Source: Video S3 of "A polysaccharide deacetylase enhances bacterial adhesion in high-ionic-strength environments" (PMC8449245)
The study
The authors compare holdfast, the polar polysaccharide adhesin, in the marine bacterium Hirschia baltica and its freshwater relative Caulobacter crescentus, and test what the enzyme HfsH, a predicted polysaccharide deacetylase, does to it.

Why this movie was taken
It is the wild-type control for a deletion mutant lacking hfsH. Exponential-phase cells mixed with AF488-WGA were injected into a 10 µm high PDMS microfluidic chamber, the flow was turned off, and the glass-liquid interface was filmed. Single panel, merged: phase contrast (grey) shows cells; green is AF488-WGA, a fluorescent lectin that binds N-acetylglucosamine in holdfast polysaccharide. H. baltica has motile swarmer and holdfast-bearing stages and reproduces by budding from a stalk at the pole opposite the holdfast. Images were stated to be taken every 20 s for 5.5 h, but the file has only 101 frames, so its real frame interval is uncertain. No clock or scale bar is visible.

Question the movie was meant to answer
When cells reach the glass, where does labelled holdfast material appear, what form does it take over time, and what happens to the cells?

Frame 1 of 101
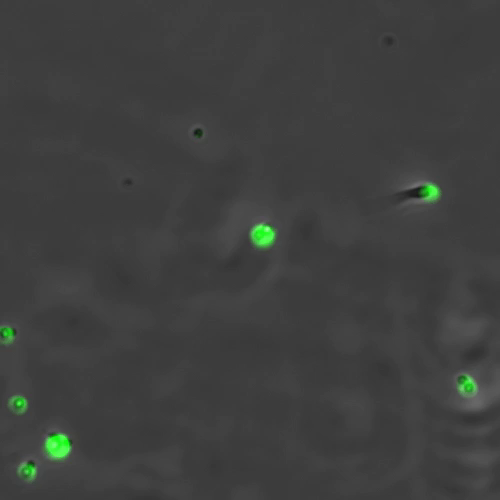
Hirschia baltica switches between a motile swarmer and an attached cell that secretes holdfast, an adhesive polysaccharide, from one pole and buds from a stalk at the other. AF488-WGA binds N-acetylglucosamine in this material, so its signal reports where exposed polymer accumulates, not how strongly it sticks. In Caulobacter, surface contact can trigger holdfast synthesis within minutes or less, and HfsH is thought to remove some acetyl groups, leaving charged amines that help the polymer hold together and stay anchored. As the presumed wild-type control, this film asks whether new holdfast stays compact and keeps its cell in place once flow stops.

Adhesion is already under way. One cell seen from the side carries WGA-labelled polymer only around one pole, while its body tapers away from it. Most other labelled sites are compact discs or rings, several with a small dark body overlapping or beside them, probably cells tilted up from the glass and viewed nearly end-on. The two broadest, brightest discs may mark older or more productive sites, though focus could contribute. A few dark bodies have little or no label and may be new arrivals. No trails of shed polymer are visible, but one frame can reveal neither secretion rate nor anchoring strength, nor confirm the strain.

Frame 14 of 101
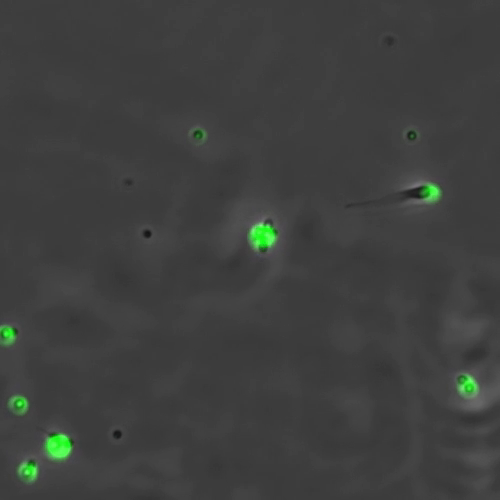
Newly arrived cells are settling and beginning to expose holdfast while still held in place. One cell lands above the side-on cell at frame 6 with no detectable label, then acquires a faint WGA-labelled rim from about frame 10. The faintly labelled cell seen at the start now has a clearer ring, with about five times its starting signal, consistent with continued secretion at an end-on pole. Another cell settles near the lower cluster but stays unlabelled, as does the newest arrival, so landing comes before detectable polymer here and the delay varies. Several older holdfasts spread while staying in place: labelled area grows by about a fifth at the central one and by half at the lowest one, but not at the side-on cell.

The large central holdfast gains a dark cell body at its edge, then others. Probably passing cells are sticking to this exposed polymer, or cells already sharing it are tilting into view. The side-on cell now shows a thin process ending in a small tip, opposite its holdfast: probably its stalk with an early bud. It sharpens with little later lengthening, so movement into focus is likelier than rapid growth. A blurred, elongated body beside the lowest holdfast shifts outward from frame 2 and is gone at frame 13, possibly a bud on an out-of-focus stalk.

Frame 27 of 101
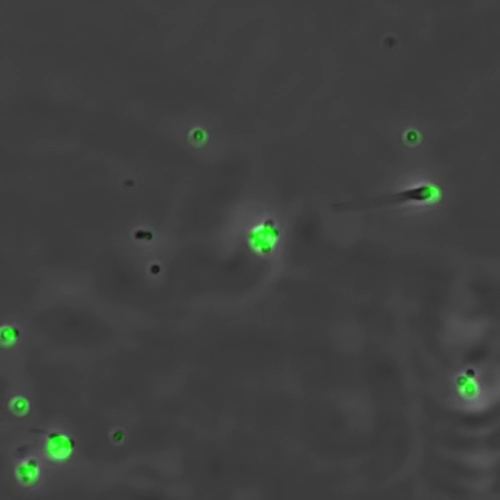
The late starters are now exposing holdfast, which strengthens the sequence of landing first and detectable polymer later. The unlabelled cell near the lower cluster gains a weak WGA signal from about frame 15, ten frames after landing, and the cell above the side-on one builds its faint rim into a clear ring. The last arrival stays bare for longer, then labels in place while another, still unlabelled cell lands beside it at frame 24. Contact probably triggers or speeds up secretion at the touching pole, though lectin binding must also build up before the signal shows.

By the end, that arrival's label sits at one end of an elongated dark profile: either the cell has tipped over, exposing its holdfast pole, or a second cell has joined it. At the right-hand cluster a new dark body appears beside the labelled polymer at frame 21 and stays, consistent with capture. The older holdfasts remain anchored and compact while most keep broadening.

Attached cells are also extending stalks. At the upper of the two lower-left holdfasts, a thin unlabelled process from a rim cell roughly doubles its visible length. The side-on cell's process blurs, yet its tip ends about a tenth farther out, so slow elongation joins the focus change.

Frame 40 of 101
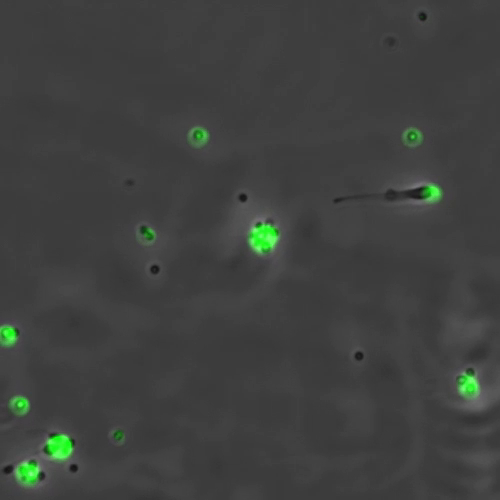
Settlement and secretion run side by side: four new cells settle on bare glass, at frames 32 and 33 and two at frame 34, and stay put with little or no WGA label, while label already present keeps rising. The unlabelled cell that landed at frame 24 beside the two-part profile is still bare, so contact alone does not set a fixed delay. Some cells may not be competent to make holdfast yet, or may make too little to detect.

That two-part profile pivots early around its labelled end, as expected if polymer anchors that pole, then its label spreads into a broader halo. Two distinct bodies remain, favouring two cells sharing polymer over one tipped cell. The central holdfast gains another cell at its margin by frame 36, and dark bodies gather around the lower holdfasts, consistent with capture by exposed adhesin.

The side-on cell's process sharpens again with its tip about 15% farther out than at frame 14, and darker and thicker. That fits a slowly growing stalk with an early bud, though flattening toward the focal plane could contribute. A rounded body appears near its base from frame 32, probably a second cell, since a bud should form at the stalk tip. The thin process at the upper lower-left holdfast also keeps lengthening, while a blurred body near the lowest holdfast grows clearer from frame 26 and is gone at frame 35, possibly a released bud.

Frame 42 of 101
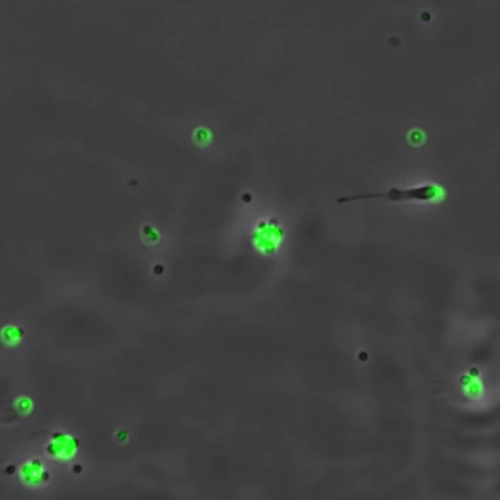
Attachment holds steady over this short interval, while swimming cells still visit the surface without necessarily staying. A blurred rod, probably a swimmer, crosses open glass near the upper-left labelled cell and is gone by the next frame. Another dark body touches the cell at the margin of the lowest holdfast, giving it a two-part outline, then leaves just as quickly. If that is a swimmer, contact close to adhesin is not enough for capture; probably a pole must meet exposed polymer, or the swimmer must be slowed long enough to bind.

The elongated cell on the other side of that holdfast becomes rounder, probably tilting upright on its attached pole, though a partner leaving would look similar.

The labelled holdfasts stay compact with their cells in place, and the whole field's common shift is stage drift, not detachment. Of the four recent arrivals, only the one at the upper right shows a first faint WGA tint, about eight frames after landing. The side-on cell's process does not lengthen.

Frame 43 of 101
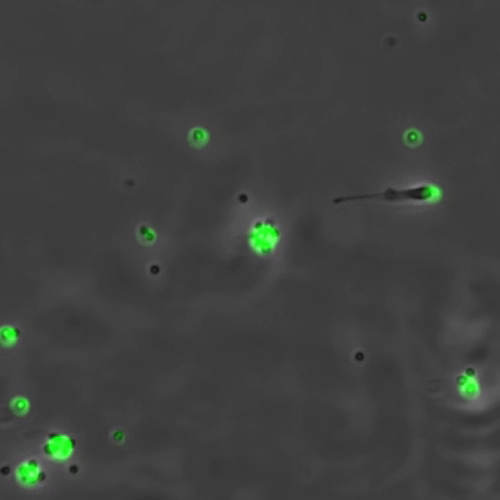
The attached population does not visibly change over this single frame step, apart from a first trace of label on one settler. Every cell and holdfast shifts together by the same small amount, so this is continued stage drift. The WGA-labelled polymer stays compact around its poles, the cells around the central and lower holdfasts keep their places, and the side-on cell's process keeps its length.

The solitary settlers are the informative ones. The upper-right one keeps its faint WGA tint, and the one beside the lowest cluster now shows a first trace, about nine frames after landing. The others, beside the central holdfast, below the two-part profile and at the lower right, are still bare, yet they hold their positions relative to labelled neighbours, as they have since landing. Something must be restraining them before polymer becomes detectable. In Caulobacter, pili make the temporary contact and draw the cell upright while the flagellum helps it sense the surface [PMC6581867], and similar structures could act here. A thin holdfast layer pressed against the glass, too small or too hidden for the lectin to report, would look the same.

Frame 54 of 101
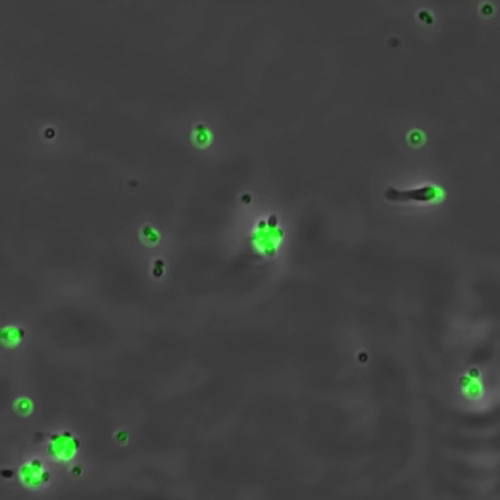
Several cells that sat bare on the glass are now exposing holdfast without having moved. Weak WGA signal appears on the cell beside the central holdfast and the long-bare cell below the two-part profile, and strengthens beside the lowest cluster. A newcomer in the upper right lands at frame 44 and labels by about frame 50, whereas that long-bare cell had waited since frame 24. Cells probably arrive differently prepared to secrete. The far-left newcomer is still bare, and the solitary lower-right cell shows at most a trace.

The long-bare cell becomes a two-body profile at frame 45, before its label is clear. That is too abrupt for budding, so a partner probably joined, though tilting is possible. Cells also gather at the upper-left and central holdfasts, while a visitor to the left-edge holdfast leaves within a frame.

Attached cells are probably budding too. The side-on cell's dark stalk tip is gone at frame 45 while the inner part of its process is still faintly visible, then all of it disappears: a released bud, or a stalk swinging out of focus. A faint line below it at frame 50 lasts one frame and is probably a swimmer. A blurred body left of the right-hand cluster builds up and vanishes at frame 50. At the upper lower-left holdfast, the lengthened stalk swells at its tip into a rounded body by frame 54, as a bud would.

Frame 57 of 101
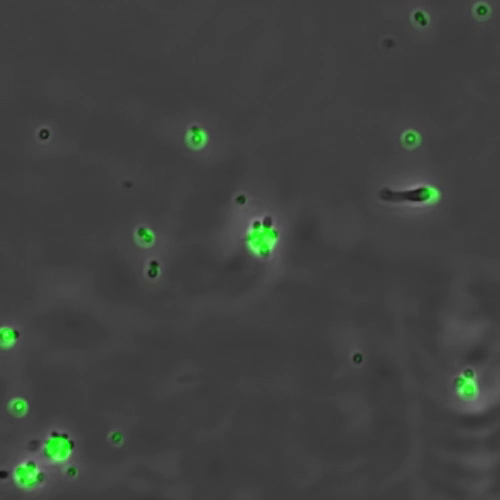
Late-settling cells keep adding exposed holdfast in place, and the gain is small because the interval is short. The WGA-labelled rims of the two sites in the upper right become clearer, and the two-body profile left of the central holdfast shows more label between its bodies. The solitary cell on the lower right now has a faint but clear tint, so its long wait was probably slow or late secretion rather than an inability to make holdfast. The ring-like cell at the far left shows only the barest trace, so the cells remain out of step.

At the upper of the two lower-left holdfasts, the stalked cell swings at frame 55 from the side of the polymer toward its top and looks rounder. Its stalk is no longer visible, but the rounded, unlabelled body that had formed at the stalk tip swings with it and stays just outside the holdfast. This fits a mother cell pivoting on its anchored pole while carrying its bud, although the connection is now out of focus. A blurred rod crosses the upper right at frame 56 and is gone by frame 57, so swimmers still pass without binding. The large holdfasts stay compact, with no trails of shed polymer.

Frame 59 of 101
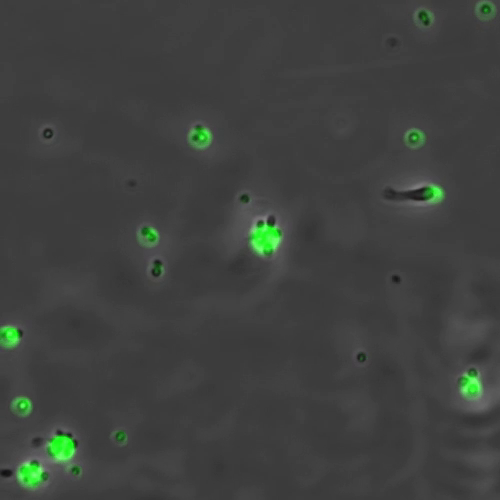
Swimmers are still sampling the surface, and touching a cell with a young holdfast does not guarantee capture. At frame 58 a dark body lies against the weakly WGA-labelled cell to the right of the lower-left holdfasts; by frame 59 it has gone, leaving that cell and its label in place. The visitor may have touched the cell body rather than its polymer, or the small holdfast may be mostly hidden against the glass. Another unlabelled body near the bottom right is also present only at frame 58. A different spot below the side-on cell is occupied at frame 59, but one frame cannot show whether that cell has attached.

The upper-left holdfast shows a second dark body within its labelled rim at frame 59, possibly another cell joining or one tilting into view. The probable bud beside the upper lower-left holdfast darkens and sharpens without label, as it comes closer to the focal plane.

The other cells and holdfasts keep their relative positions, without a clear gain in label, so secretion is too slow to register over two frames.

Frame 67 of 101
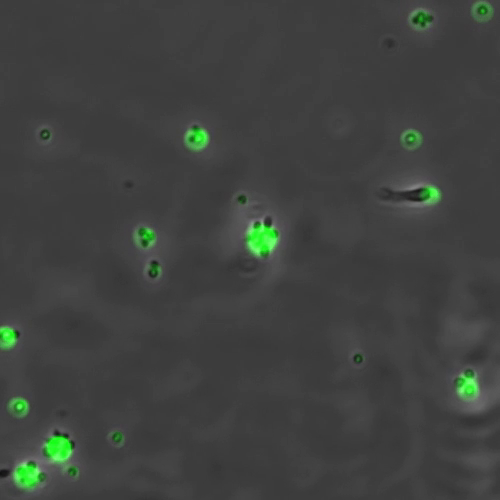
Small shared holdfasts are now collecting cells, so young polymer can capture neighbours as well as anchor its maker. The labelled site at the upper right grows from two dark bodies to three by frame 62, with a more lobed outline at frame 67. The upper two-body group left of the central holdfast gains a third body only at frame 67. Such abrupt additions within the labelled polymer suggest swimmers sticking to it, since a bud should enlarge gradually at a stalk tip, though tilting could reveal a hidden cell.

The rosettes are probably also shedding daughters. The rounded body beside the upper lower-left holdfast, which formed at a stalk tip, lies farther out as a sharp rod at frame 61 and is gone at frame 62, while the attached cells stay. That is what release of a motile bud should look like, though the final break is not seen.

The ring-like cell at the far left now carries a clear weak WGA signal in place, and the solitary lower-right cell's tint strengthens, both fitting delayed secretion after landing. The body below the side-on cell was a brief visitor, gone by frame 60. The large holdfasts stay compact and anchored.

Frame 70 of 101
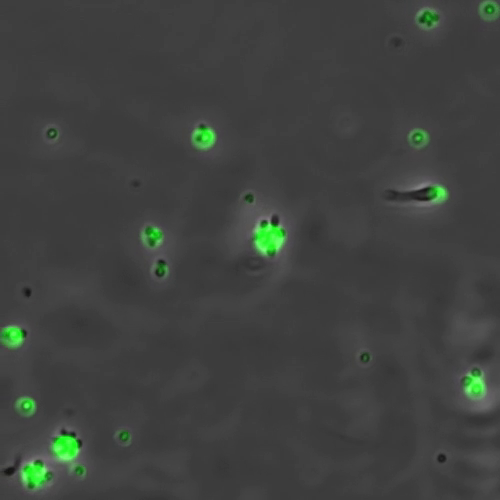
A new cell has settled on open glass below the right-hand cluster, and it starts unlabelled like earlier arrivals. It appears by frame 68 and keeps its place relative to its neighbours through frame 70, so something already restrains it. The lack of WGA signal suggests initial contact made without much exposed holdfast, or a deposit too small to detect. The lowest holdfast gains a dark body at its rim at frame 69, which stays, consistent with capture.

Other contacts are brief or unproven. A dark body left of the upper multi-cell group is there only at frame 69. Another appears above the left-edge holdfast at frame 70, possibly the same swimmer. The elongated cell left of the lowest holdfast acquires a slanted, unlabelled extension that is only a blur at frame 68 and sharpens by frame 70. This gradual appearance suggests a cell or a bud-bearing stalk swinging into focus rather than a swimmer arriving.

The two small shared holdfasts keep the cells they recently gained, which favours capture over a passing visit. The large holdfasts stay compact, and the whole field's shift is stage drift.

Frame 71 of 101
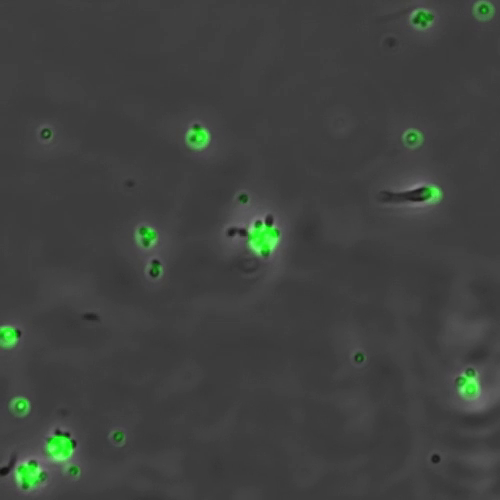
The central holdfast has gained a new contact: an unlabelled, two-lobed body now lies end-on against its WGA-labelled margin, where there was open glass one frame earlier. It is too large and sudden to have grown there, so it probably swam in. The two lobes could be a budding cell, mother and bud joined by a short stalk, or two swimmers arriving together. Touching with one end suits polar binding to exposed polymer, but one frame cannot separate capture from a visit.

The slanted extension beside the lowest holdfast persists and looks sharper, as expected for a tilted cell or a bud-bearing stalk coming into focus. The body above the left-edge holdfast is gone, and a blurred rod lies on open glass to its right, perhaps the same swimmer.

The newest settler below the right-hand cluster stays in place without detectable label. The other holdfasts remain compact, shifting only with the stage.

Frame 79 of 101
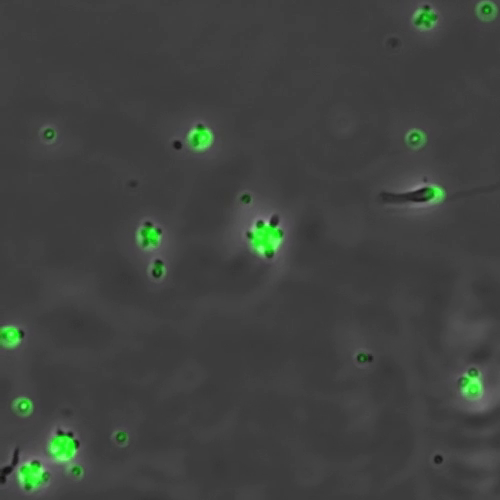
The shared holdfasts are still capturing cells. The two-lobed body at the central holdfast becomes a single dark body on the WGA-labelled margin by frame 72 and stays there. Either it pivoted upright on one bound pole, or one of two swimmers left, so the contact became attachment for at least one cell.

The upper multi-cell group left of the centre gains a dark body by frame 75 and another by frame 78, both persisting. The steps are too abrupt for budding, so swimmers probably stuck to the polymer, though tilting could reveal hidden cells. The small upper-right group also gains a body at its edge at frame 73.

The slanted extension beside the lowest holdfast settles into a rod joined end-on to the elongated cell, possibly mother and bud. Bodies beside the upper-left holdfast and the solitary lower-right cell appear only at frame 79, so capture is unproven. The thin line reaching past the side-on cell's holdfast pole is equally sudden, more likely a swimmer's streak than shed polymer, since it carries no label.

The newest settler remains anchored but unlabelled, while the large holdfasts stay compact.

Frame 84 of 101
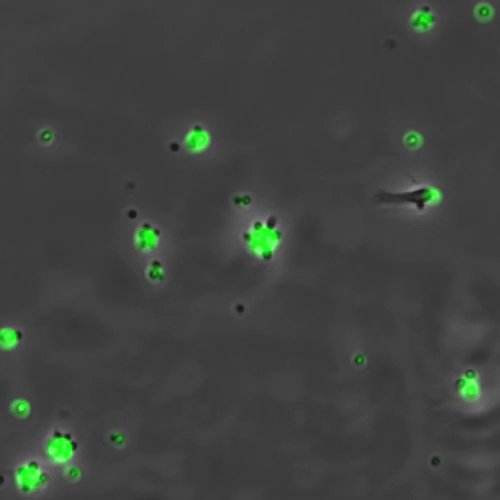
Weakly labelled holdfasts are now capturing cells, so a polymer patch need not be large to bind a neighbour. The small site beside the central holdfast gains a second body by frame 81, and the one right of the lower-left holdfasts by frame 82. The lower small group left of centre gains another by frame 80. All persist, and each step is too abrupt for bud growth, though tilting could mimic it. At frame 84 a dark body also appears against the side-on cell beside its WGA-labelled pole, another possible capture.

Two more cells land on open glass, one below the central holdfast and one above the upper multi-cell group, and hold position unlabelled. The settler at the lower right may be gaining its first WGA tint, fitting delayed secretion.

The body near the upper-left holdfast has stayed, but the solitary cell's visitor and the unlabelled streak are gone by frame 80, confirming both as transient. The slanted rod left of the lowest holdfast and the elongated cell it joined also vanish together at frame 80, leaving the round body beside them. A joined pair swimming off or swinging out of focus would both fit.

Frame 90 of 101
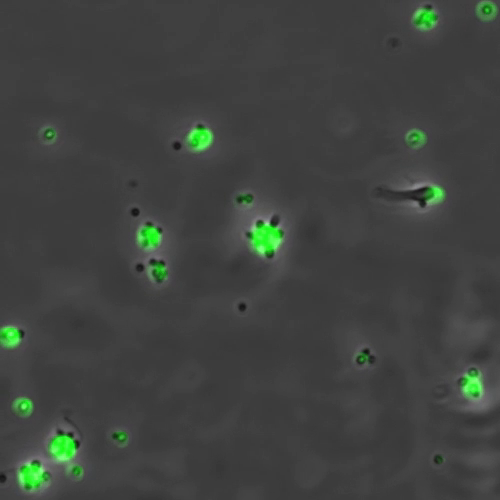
Small holdfasts are growing into rosettes as swimmers stick to exposed polymer. The solitary, weakly WGA-labelled cell at the lower right gains one neighbour by frame 88 and a second by frame 89, both touching its label and staying. The lower small group left of centre gains a body by frame 85 and another by frame 86. These steps are again too abrupt for budding, and two additions in succession at a lone cell make a hidden cell tilting into view less likely. At the right-hand cluster a rod touches the labelled polymer at frame 87 and remains as a compact dark body on its rim, as if it landed and tipped upright. The body beside the side-on cell's pole also stays, which favours capture.

A horizontal rod lies left of the lower small group at frame 87, and from frame 88 a round, unlabelled body sits closer to it. It is probably the same swimmer landing and tipping upright on one pole, just short of the polymer.

The settler at the far lower right keeps a weak WGA tint, supporting delayed secretion, while the other recent settlers remain bare but held. A thin unlabelled arc beside the upper lower-left holdfast could be a stalk swinging into focus. The large holdfasts stay compact.

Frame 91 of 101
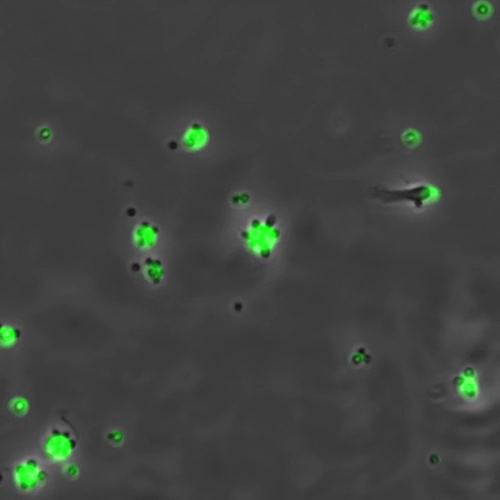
The attached population holds through this single step. Cells and holdfasts shift together, so this is stage drift again, and the WGA-labelled polymer stays compact with no trails. The young rosette at the lower right keeps both of its recent neighbours, which further favours capture over a passing visit. The round, unlabelled body beside the lower small group also keeps its distance from the polymer, so it is probably held to the glass by its own attachment rather than by that shared holdfast.

The thin arc beside the upper lower-left holdfast persists and still carries no label. That argues against a swimmer's streak and fits a stalk in focus, though nothing shows which cell it belongs to.

Two small differences remain unproven. A body at the far end of the lower small group looks more distinct, probably from a slight tilt or focus change. A dark body also seems to touch the outer side of the left-edge holdfast, but it is partly cut off and could be a visitor.

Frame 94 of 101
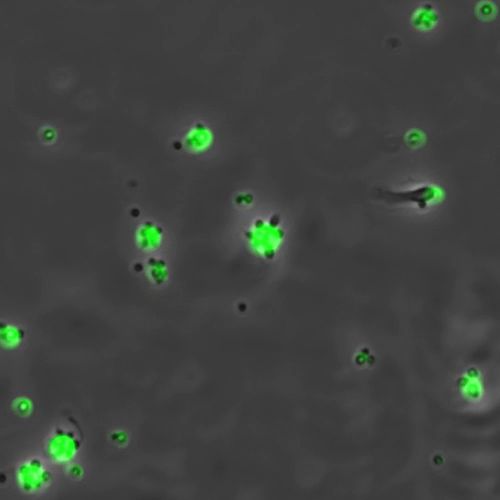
Swimmers keep sampling the glass, and most contacts are still reversible. A rod near the lower edge and a faint streak beside the lower-right rosette appear only at frame 92. A rod above the right-hand cluster and a round, sharply focused body on open glass to the left appear only at frame 93. That round body looked just like an upright settler, yet it left within one frame, so an end-on posture alone does not mean the cell is bound. Known settlers have held on for many frames, so they probably have an additional attachment, perhaps thin holdfast too sparse for the lectin to report.

The body at the outer margin of the left-edge holdfast persists, which now favours capture over a visit. Stage drift also brings into view a bare cell just beyond the lowest holdfast, already partly visible at frame 91, so it is not a new landing.

The free end of the unlabelled arc beside the upper lower-left holdfast begins to darken and thicken, as an early bud at a stalk tip would. A blurred body beside the right-hand cluster is gone at frame 94 and may have been a released bud. The rosettes keep their cells, and the WGA-labelled polymer remains compact without a clear gain.

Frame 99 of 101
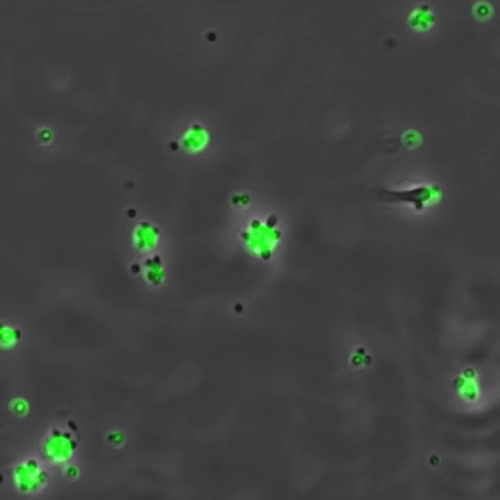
The stalk-like arc beside the upper lower-left holdfast is probably growing a bud at its far end. Its tip thickens and darkens from frame to frame until it is a short, dark rod by about frame 97, with only a thin curve leading back toward the attached cells. This gradual change fits a bud enlarging at a stalk tip better than a swimmer's sudden contact, though movement into focus could add to it. Another dark body nearby at frame 97 alone is probably a swimmer.

The side-on cell's holdfast gains a dark body at its rim at frame 96, which stays, and its labelled area, long nearly constant, broadens slightly. That is consistent with another capture, though a cell tilting into view is possible.

Swimmers still mostly visit and leave: one beside the left-edge holdfast and a rod near the solitary cell below the central holdfast are both gone by frame 98. At frame 99, an extra body touches the polymer of the lower small group left of centre, and another stands on open glass near the top. Neither is yet proven attached.

The bare settlers remain held without clear WGA label, and the large holdfasts stay compact, keeping their cells.

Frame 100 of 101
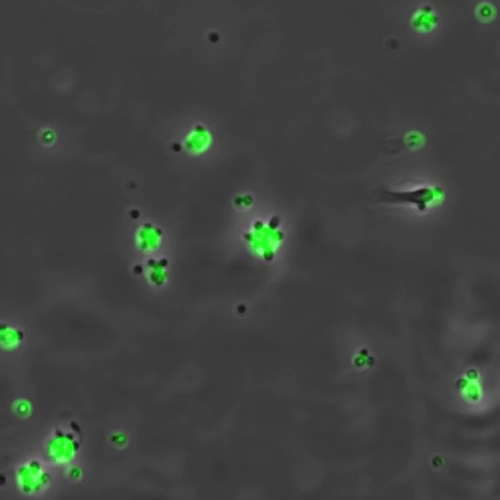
The lower small rosette left of centre keeps its newest contact for a second frame, and the body is still settling. It and the neighbouring dark body on that rim now sit farther apart along the WGA-labelled edge, while both still touch the polymer. That fits a cell held by one pole and pivoting on it, or sliding slightly before more bonds form. One swimmer replacing another between frames is possible, so capture is now likelier but not certain.

The body on open glass near the top also holds its place relative to its neighbours. It carries no WGA label, so if it is attached, it is at the same early stage as previous settlers. Two frames are few, given how briefly similar upright bodies have stayed.

Elsewhere the system does not visibly change. The rod at the end of the stalk-like arc persists, favouring a stalked cell over a passing swimmer, and the large holdfasts stay compact, moving only with the stage.

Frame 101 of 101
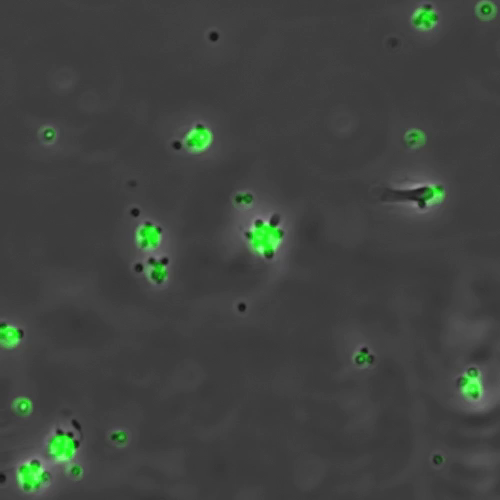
The attached population holds through this last step, and the whole field shifts together with the stage. The lower small rosette left of centre keeps its newest contact for a third frame, with both rim bodies still touching the WGA-labelled polymer, so capture is now the better reading than a visit. The unlabelled body near the top also keeps its place. It is probably bound, though three frames cannot show that it will stay or secrete.

Over the film, labelled polymer appeared where cells had already settled, after variable delays. Most patches broadened but stayed compact, held their cells and gathered neighbours, while most brief visitors left. Attached cells also extended stalks, and at least one probably released a bud. No trails of shed polymer formed, although with flow off little was pulling on it. That is what cohesive, anchored holdfast should look like and fits the presumed wild type, but only comparison with the hfsH mutant could tie it to deacetylation. How bare settlers hold on remains open: pili, the flagellum, or holdfast too thin to detect.

